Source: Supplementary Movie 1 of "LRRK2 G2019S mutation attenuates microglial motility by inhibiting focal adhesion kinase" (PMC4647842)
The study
The authors culture microglia, the brain's macrophages, from mice and test whether LRRK2 and its disease mutation G2019S, which raises its kinase activity, affect how these cells move.

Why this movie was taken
It compares primary microglia from G2019S-LRRK2 transgenic mice (GS-Tg) with microglia from non-transgenic littermates (non-Tg). Both are given 100 μM ADP, a purine released by damaged cells. No fluorescent marker is described; the images are greyscale transmitted light and look like phase contrast. Inverted Zeiss microscope, 20x objective, one image every 5 s for about 20 min after ADP. No clock, scale bar or label is visible in the two frames checked. The first and last frames show different fields, so the file probably plays one genotype after the other; which comes first is not certain (the caption names non-Tg first). A change of field is a cut, not cell movement.

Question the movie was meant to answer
How do the edges, shape and position of microglia behave after ADP, and is this the same or different in the two genotypes?

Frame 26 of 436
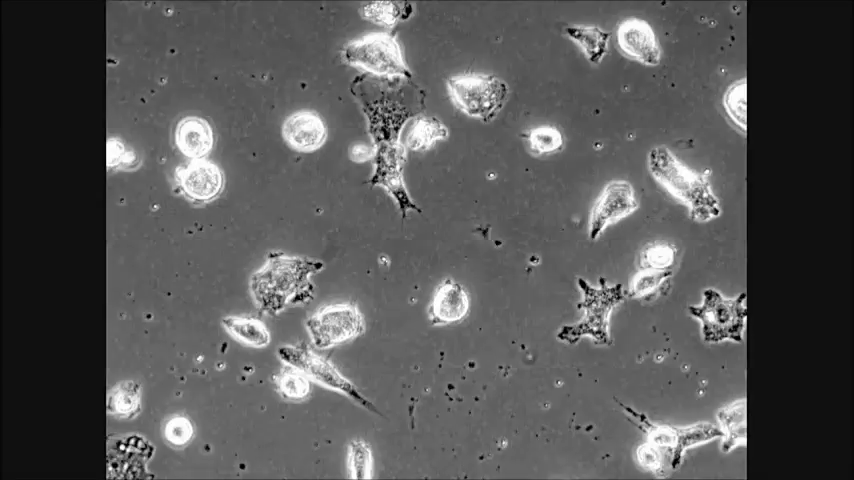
These are primary mouse microglia, brain macrophages that crawl by pushing out thin actin-filled lamellipodia, gripping the substrate through integrin adhesions and pulling up the rear with myosin. The opening title names them non-Tg, so they carry normal LRRK2 and set the reference. ADP leaking from damaged cells normally tells microglia where injury lies. In other work it attracts them through the Gi-coupled receptor P2Y12, and PI3K activity is needed for the movement, although the main Gi-linked isoform, PI3Kγ, is largely dispensable (PMC7769883). Rac and Arp2/3-branched actin probably then build the ruffles while kinases such as FAK help adhesions turn over. Here ADP bathes the whole dish, so it can stimulate movement without supplying a stable direction. The experiment asks whether overactive G2019S LRRK2 alters that edge and adhesion machinery.

The population is mixed in attachment and polarity. Rounded, strongly refractile cells are thick and probably weakly spread, whereas thin, phase-dark, granular cells are spread flat, some star-shaped with several blunt arms gripping the substrate and no single front. A few already look polarized: one in the close-up has a broad, ridged end, probably a ruffling lamella, tapering to a dark tip that may be its tail, and another cell below centre-left draws out a long, thin process. One frame cannot show whether these edges are advancing or retracting, or how much of this shape ADP has caused.

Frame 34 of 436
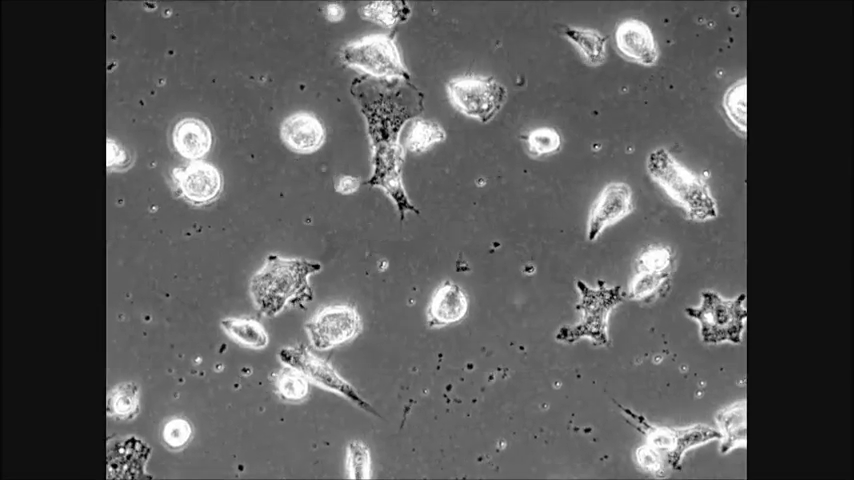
Over this short interval, somewhat under a minute, the attached microglia remodel their edges without clearly relocating. The broad, ridged cell in the close-up shifts the small folds along one side while its pointed corners hold. Nearby, the squarish cell's outline becomes rounder. Near the upper right, a dark, spiky cell grows paler and rounder-bodied but keeps its drawn-out tip, perhaps thickening as part of its lamella retracts. This fits local actin assembly and collapse over adhesions that still grip. The star-shaped cells barely change, so their several anchored arms probably balance one another.

The fastest mover is a small cell that leaves the flank of the large flat cell, its outline turning ragged. Loose debris travels in a similar direction, and its pace seems too fast for lamellipodial crawling, so I read this mainly as a weakly attached cell carried by fluid, not ADP-driven migration. With no pre-ADP baseline here, the ruffling cannot yet be credited to ADP.

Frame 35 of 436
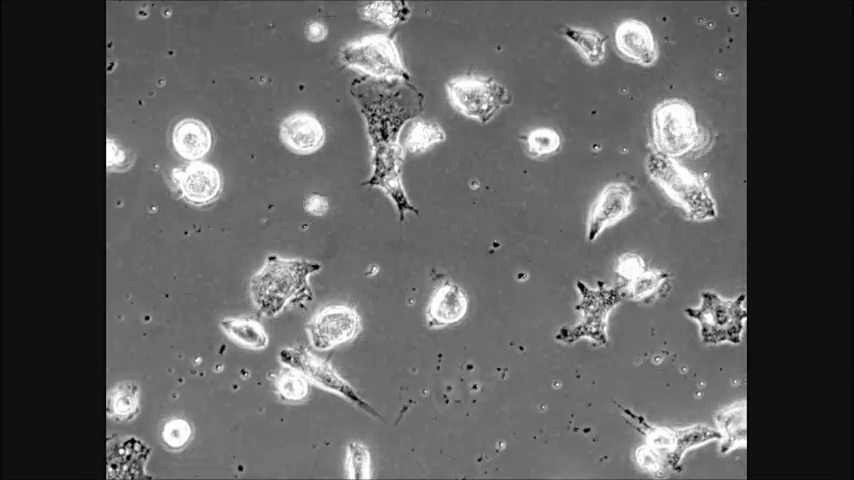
The microglia now separate clearly by how well they grip. A large, rounded, highly refractile cell sweeps in from the field's edge and comes to lie against one end of the elongated cell, crossing more than its own width between two consecutive images. Macrophages in culture usually crawl micrometres per minute, so lamellipodial actin could not do this. The loose small cell keeps travelling away from the large flat cell, and the upper cell of the refractile pair slides toward the star-shaped cell. Loose particles shift the same way, which strengthens the fluid-drift reading. The whole field also brightens by about 8% in this one step, so liquid was probably added to the dish here, plausibly the ADP, and imaging may have paused; the true interval is unknown.

The spread cells barely move: the tapered cell keeps its dark tip, the elongated cell its outline and the star-shaped cells their arms, probably because integrin adhesions resist the flow. The newcomer's pale side lobe could be a membrane fold or motion blur. Its contact looks passive, and nothing yet shows attachment or an ADP-driven approach.

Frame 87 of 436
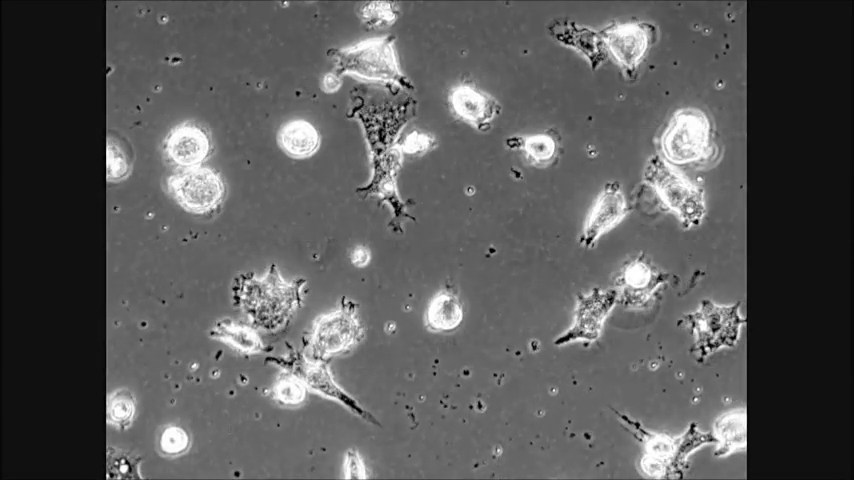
The attached microglia switch from quiet edges to vigorous ruffling, probably by Rac- and Arp2/3-driven actin assembly. The first part of these roughly 5 minutes is subdued, and one spread cell even loses a pointed corner. Dark, curled folds then multiply on many separate cells in the second half. The large flat cell folds the corners of its broad end and branches its narrow tip, the squarish cell becomes fringed with spikes, and the small spiky cell near the upper right spreads a dark lamella and meets its refractile neighbour. In the last quarter the first flat lamellipodium appears: the middle cell of the small cluster near the right edge slides a smooth, thin sheet out from under its body, so new membrane is already being held down against the substrate.

Such near-synchronous onset suggests a shared stimulus, plausibly ADP; if the earlier fluid surge was its addition, this is a delayed response, but that is a guess. Most cell bodies barely travel, so protrusion is outpacing net migration. One star-shaped cell draws in arms and lengthens into a pointed process, so its anchors were less balanced than I proposed. Several rounded cells stay smooth, perhaps too weakly attached to spread. The drifting cell has slowed, so the flow has probably eased.

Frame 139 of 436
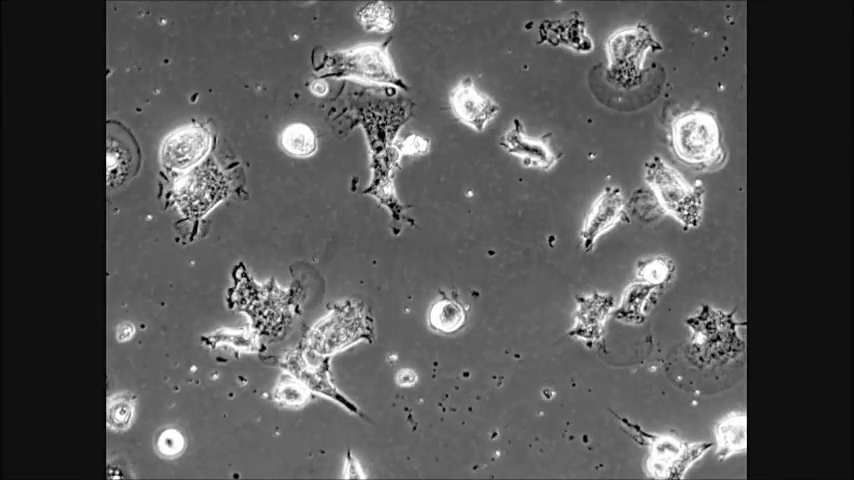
The microglia move from ruffling to spreading: several now push out thin, smooth lamellipodia that stay flat, probably because new integrin adhesions hold the Arp2/3-built sheet down. The middle cell of the small cluster near the right edge keeps widening the sheet it had already begun, and others open in turn over these roughly 5 minutes. The refractile cell near the upper right grows a broad crescent, with granular cytoplasm advancing behind it, as it parts from its spiky neighbour. One corner of the left star-shaped cell extends a rounded lobe, and the star-shaped cell at the right edge passes from spiky ruffles to a wide fan.

The lower cell of the rounded pair loses its bright halo and flattens, spikes first, then a ribbed veil. So its earlier smoothness did not mean it was too weakly attached to spread, as I had suggested, though the solitary round cell still does not respond.

The sheets face different directions, as expected if uniform ADP triggers polarity without orienting it. Most bodies barely move, so fronts are forming before migration.

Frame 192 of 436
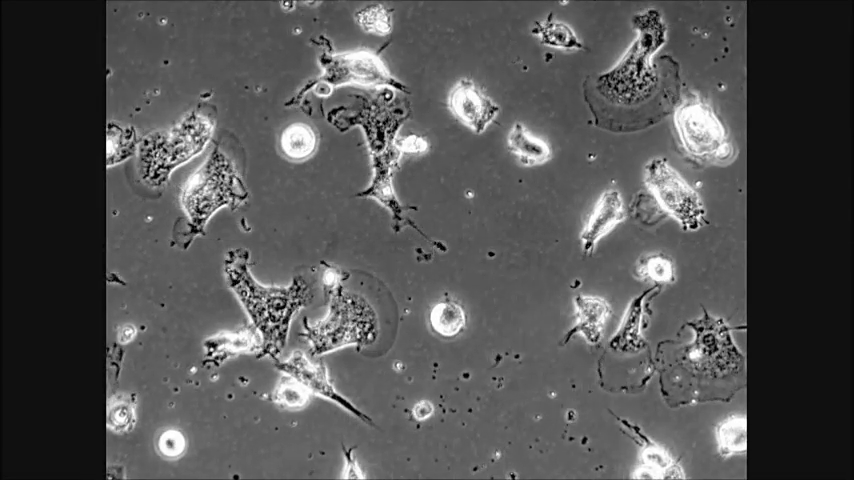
Several microglia now turn their fronts into cell-body movement, over roughly 5 minutes. Near the right edge, the middle cell of the small cluster pushes its lamella outward. Its granular body then follows, stretching a narrow tail toward the refractile neighbour it had been touching, probably as myosin pulls the rear against adhesions that still grip. The upper-right cell instead lengthens both ways, its front widening while the opposite end extends, so it is stretching more than travelling.

The upper cell of the left pair loses its halo, flattens and separates from its partner, which then opens a smooth sheet. The cell beside the left star-shaped cell spreads a broad fan steadily.

Not every sheet keeps growing. The left star-shaped cell's lobe is intact until a small refractile cell drifts down onto it and stays; the lobe then stops widening and leaves only a thin, faint veil. The landing may have stopped it, but a chance match is possible. The star-shaped cell meanwhile draws its opposite corner out into a long, ruffle-tipped arm, so its growth has shifted sides. The cell at the left edge folds its smooth rim into ruffles. The solitary round cell remains unresponsive.

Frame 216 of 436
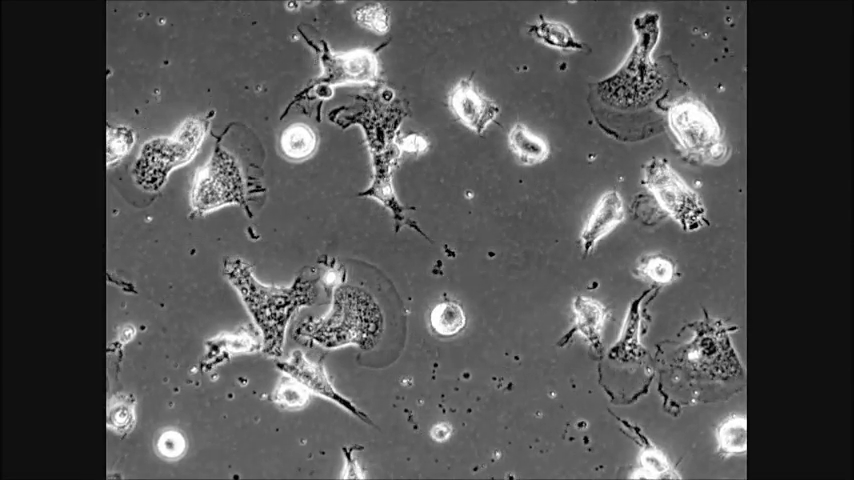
Rear release now joins front extension in the left pair, over about 2½ minutes. The lower cell narrows its ruffled rear foot to a thin tail, then draws it in during the second half, leaving a rounded, haloed rear and a dark speck near the old tip, possibly shed membrane. Myosin contraction and adhesion disassembly probably drive this. Its lamella widens on the opposite side, though dark ribs suggest that part of the sheet is folding. Its partner keeps its smooth sheet facing away while its rear half narrows and turns refractile, so the two polarize in opposite directions.

The cell beside the left star-shaped cell keeps widening its smooth fan and becomes crescent-shaped. By contrast, the upper-right cell advances its free front only a little while its tail tip nearly holds and its neck thins, so adhesion there still limits travel. Where the side of its fan meets the refractile neighbour, the sheet buckles into a dark, curled fold, perhaps because contact blocks it or locally halts protrusion. The large cell at top centre rounds its body but keeps and lengthens its thin processes, as if contracting between remaining anchors. The solitary round cell remains unresponsive.

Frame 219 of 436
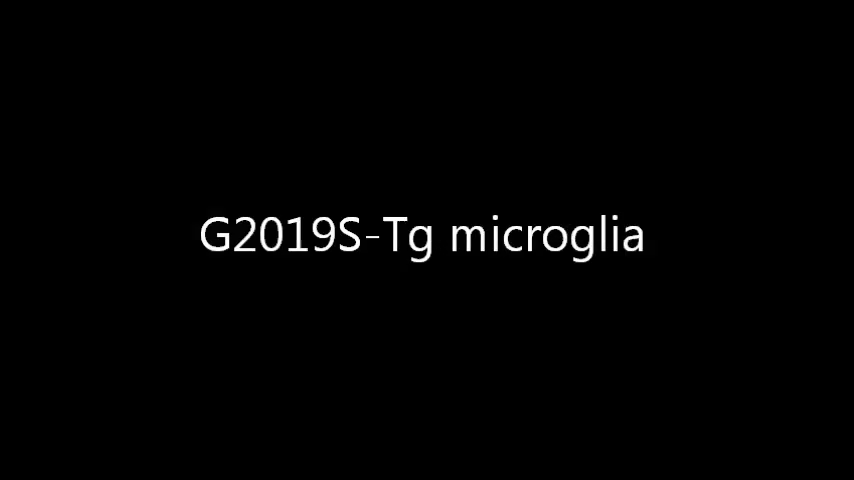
No cells are visible here: a title card naming G2019S-Tg microglia ends the first recording, so the disappearance of the cells is an edit. The cells followed so far were the non-transgenic littermates, as the opening title stated.

They therefore set the reference. With normal LRRK2 activity in ADP, many attached cells ruffled, then spread flat lamellipodia in different directions. Some bodies followed, and at least one cell withdrew its tail, while a few round cells never responded. The area covered by cells, which was lowest shortly after the fluid surge, ended about 45% above that low point and was still high at the cut, so net spreading lasted through the whole recording.

The next cells should carry the overactive kinase. If it disturbs adhesion turnover, for example through FAK, I would expect ruffles that fail to become stable sheets, or tails that stay stuck. If the ADP-to-actin pathway is unaffected, the same sequence should appear. These are predictions. Because this is a different field, starting attachment must be compared before any difference is credited to genotype.

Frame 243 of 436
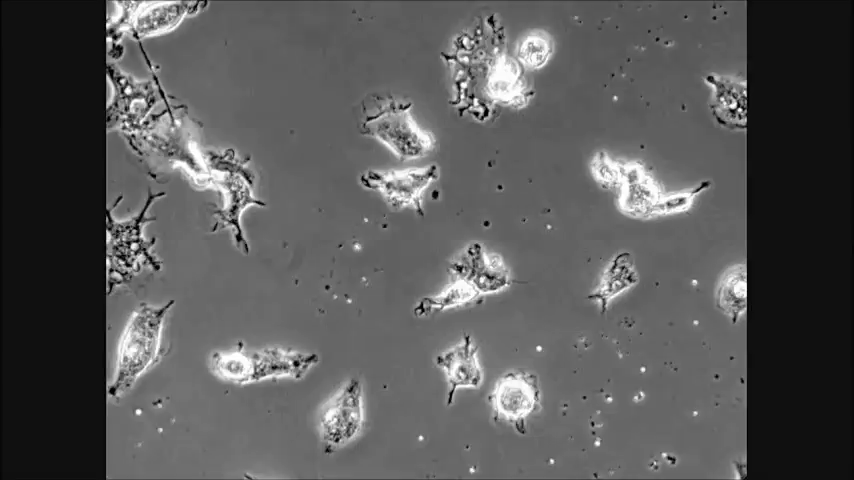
The G2019S-LRRK2 microglia now in view are attached and already have active-looking edges, so the mutation does not prevent adhesion or the building of actin-rich protrusions. One upper-central cell carries a thin, folded veil along one side, probably a ruffling lamella built by Rac and Arp2/3. The flat cell near the upper left has a smooth, pale margin where it meets a spiky neighbour.

Many others end in short, dark spikes or blunt, branched arms, most clearly at the left edge. These could be filopodia, curled ruffles or anchored tips left behind by retraction; a single view cannot separate new growth from slow release. Fewer cells are rounded and refractile than at the start of the first recording, and one of those has a ragged fringe. The two fields therefore do not start alike: this one holds more cells that are already flattened, which leaves fewer round cells to spread later.

No broad, smooth fan like those the non-transgenic cells formed later stands out, but this is early in the recording. Whether these edges mature into sheets and pull their bodies along is the genotype test.

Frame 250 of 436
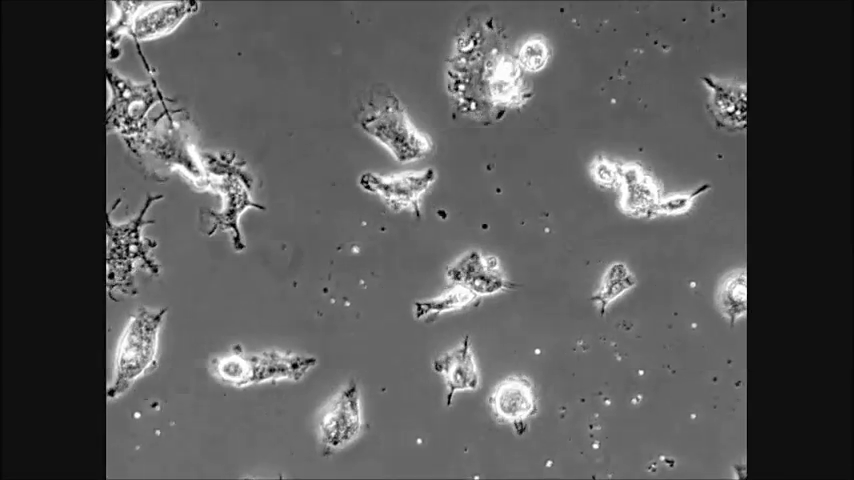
The G2019S microglia remodel their edges within about 35 s while their bodies stay put, so their actin turnover is already fast. The upper-central cell loses the dark fold that crossed its veil, and granular cytoplasm now reaches into the area behind it, as if the ruffle is settling and the cell is spreading forward. The large granular cell at the top gradually fills the gaps between its dark, knobby projections with thin, pale membrane, and the spiky cell near the upper left opens a small, smooth lobe between two arms. These look like early lamellipodia, probably Arp2/3-driven, though whether they will hold is unclear.

Other edges withdraw: the small cell right of centre loses its curled upper rim and rounds off, and the round cell's fringe shortens. The left-edge cell keeps its branched arms, consistent with firm anchorage.

Protrusion and small-scale retraction therefore both work with the mutant kinase. This interval is too short to judge adhesion turnover or migration.

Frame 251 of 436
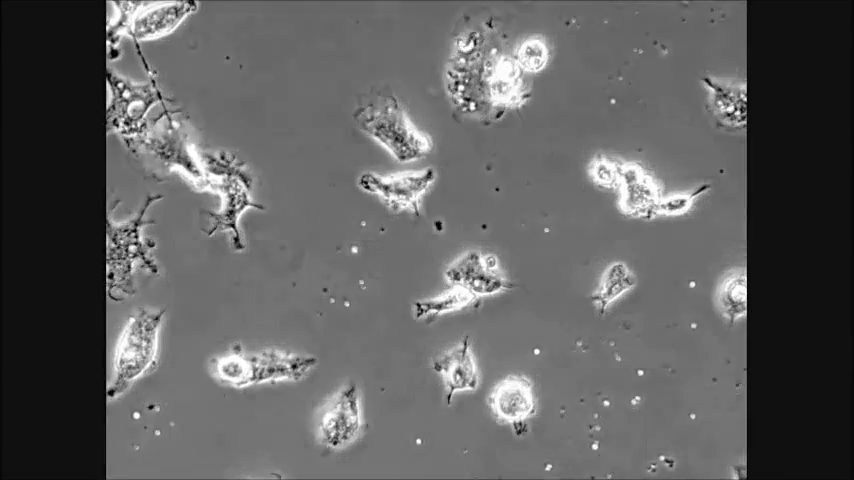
The G2019S microglia hold their shape and position between these two consecutive images. The refractile cluster near the right keeps its contacts, its end cell keeps the dark, straight process, and the small cell below it keeps its forked tip. Edges look slightly softer across the whole field at once as the field brightens by about 10%, which fits a focus and illumination change better than simultaneous retraction.

Loose particles do jump or vanish while the cells stay put, suggesting brief fluid movement that integrin adhesions resist; even the round cells stay in place. The first recording brightened in the same abrupt way after nearly the same delay, together with its fluid surge, so liquid was probably added at this point in both, plausibly the ADP, though nothing labels it. If so, the ruffling and small lobes I described just before were baseline activity of the mutant cells, and the test is whether new ruffles and flat sheets follow in the coming minutes.

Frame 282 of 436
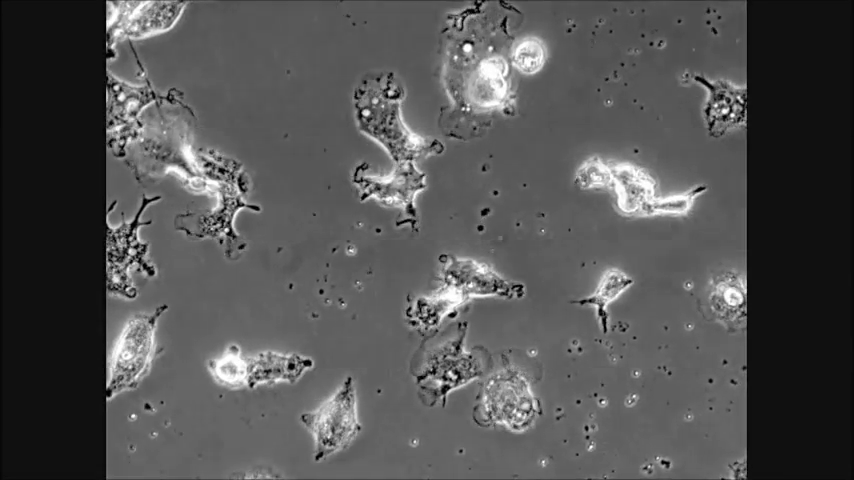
The G2019S microglia now ruffle and spread within about 3 minutes, which fits a response to ADP soon after the fluid disturbance. Edges sharpen into dark, curled folds first; focus also shifts, so I rely on changes in outline. By mid-interval the large granular cell at the top lays down a thin sheet. The spiky lower-central cell then opens broad lamellipodia on both sides, while its round neighbour loses its halo and flattens behind a ruffled skirt. Arp2/3-driven protrusion followed by new adhesion probably explains this sequence.

The mutant kinase therefore does not block ruffle-to-sheet conversion, weakening my prediction of unstable ruffles, although persistence is untested. Cell-covered area starts rising within 1–2 minutes of the disturbance, against about 3 in the first field, so spreading may begin sooner here; focus and the flatter starting cells could contribute.

Movement lags behind: the upper-central cell's veil curls up as its lower end reaches its neighbour, and the small cell right of centre narrows behind branched spikes. Most bodies stay put, and the left-edge star-shaped cell keeps its arms, so weak translocation or tail release remains possible.

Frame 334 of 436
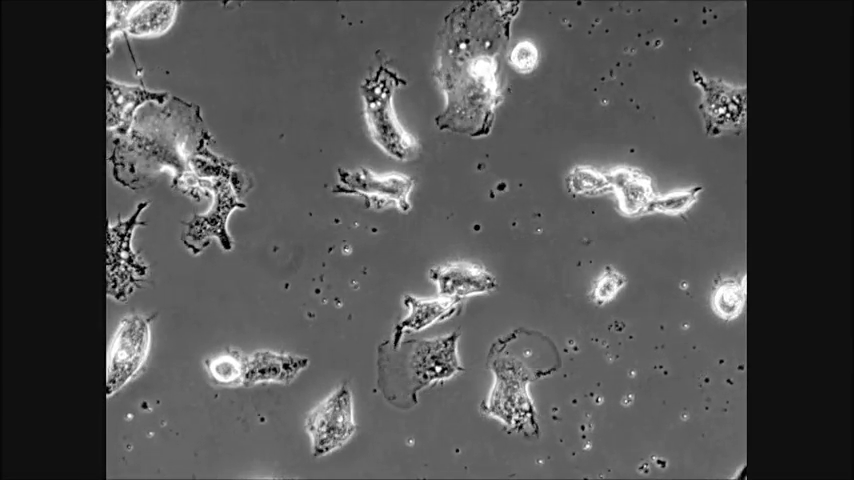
The G2019S microglia now polarize and release rear attachments, which weakens my idea that the mutation simply leaves tails stuck. Over about 5 minutes, the upper cell of the upper-central pair quickly withdraws its foot and rounds that end, while branched ruffles extend at the other. Its partner briefly spreads its lower leg, then thins it and pulls it in late as ruffles reach sideways. Myosin contraction and local adhesion disassembly probably explain both.

The lower-central cell loses one of its two opposing sheets and steadily widens the other, so Rac-driven protrusion has probably settled on one side. Its neighbour elongates and opens a smooth, rounded fan within the first third, then widens it while dark folds gather along the rim. Sheets can thus last minutes with the mutant kinase, but their edges already begin to curl, and the area covered by cells peaks early here and then stops growing.

Bodies still advance little. The small cell right of centre retracts its spikes and rounds up without making a front, and the right-edge cell loses its flat skirt. Retraction without matching protrusion may therefore limit travel in some cells, though a few cells cannot establish a genotype difference.

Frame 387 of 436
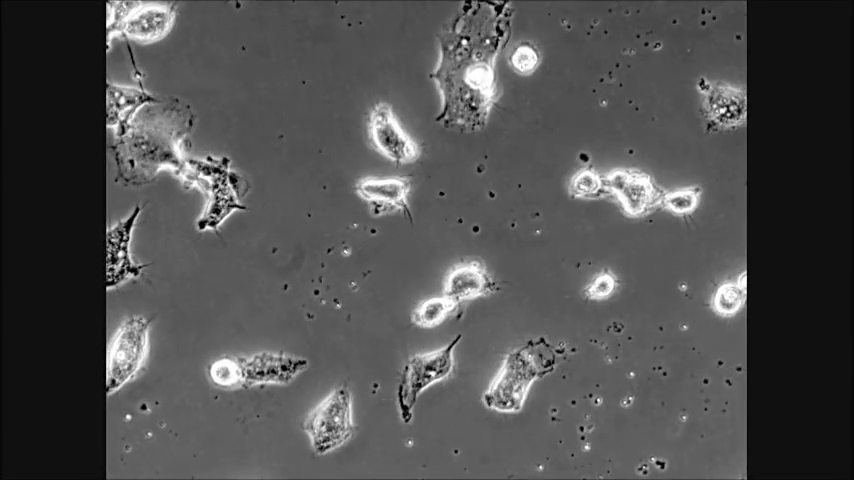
The G2019S microglia now shift from spreading to contraction, losing fronts without gaining much ground over about 5 minutes. The lower-central cell's broad sheet narrows steadily and is gone by the end, leaving a spindle pointed at both ends. Its neighbour's fan folds further into ruffles early; a brief side lobe fails and its rear feet withdraw, so the body shortens toward a small ruffled front. Neither sheet outlasted a few minutes.

The upper-central pair pulls in its branched ruffles and becomes compact and haloed, as do the two touching cells below it. Fine, straight fibres trail from some shrinking edges, probably retraction fibres still held by adhesions while myosin draws in the cortex. The left-edge star-shaped cell loses its branched arms to one smooth point, and the spiky cell above it pulls in its lower ruffles. Only the smooth flat cell at the upper left and the two spread cells at the lower left change little. Cell-covered area falls by about one sixth.

This revives my prediction of unstable protrusions, perhaps through faulty FAK-dependent adhesion turnover. Fading ADP signalling or stress could also explain it, although several reference cells kept widening fans late in their recording.

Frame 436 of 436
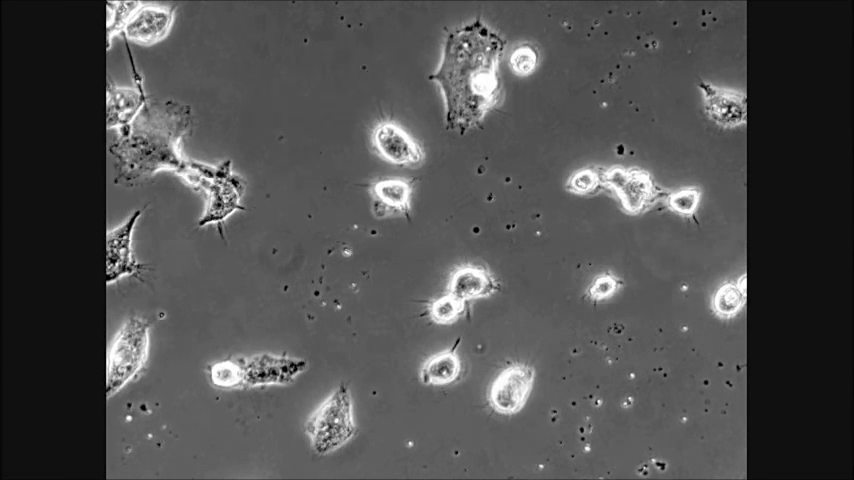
The G2019S microglia finish by rounding up: over about 5 minutes, contraction outpaces protrusion and no broad new front forms. The lower-central cell pulls in its long, dark foot, mostly in the first half, becoming compact and haloed but keeping its thin upper tip. Its neighbour folds up its last ruffled front over the same period, then settles into a smooth oval fringed with fine fibres. The lower cell of the touching pair shifts toward its partner as straight fibres lengthen behind it, so this displacement looks more like recoil than crawling. The large top cell stays flat but loses its upper ruffled margin and bows inward between pointed anchors.

Myosin is probably drawing in the cortex while adhesions still hold the fibre tips. That fits lamellipodia poorly supported by adhesion turnover, possibly through reduced FAK activity, but FAK is not measured here.

Several flat cells along the left side keep their bodies in place, so rounding is not universal. Still, cell-covered area, which had risen by a quarter to a third after the disturbance, is back at or below its starting value, whereas the reference field ended about 45% above its own low point. Initial ruffling and spreading resembled the reference cells; maintaining a front and travelling behind it looks weaker. One field per genotype cannot exclude stress, fading ADP or sampling.

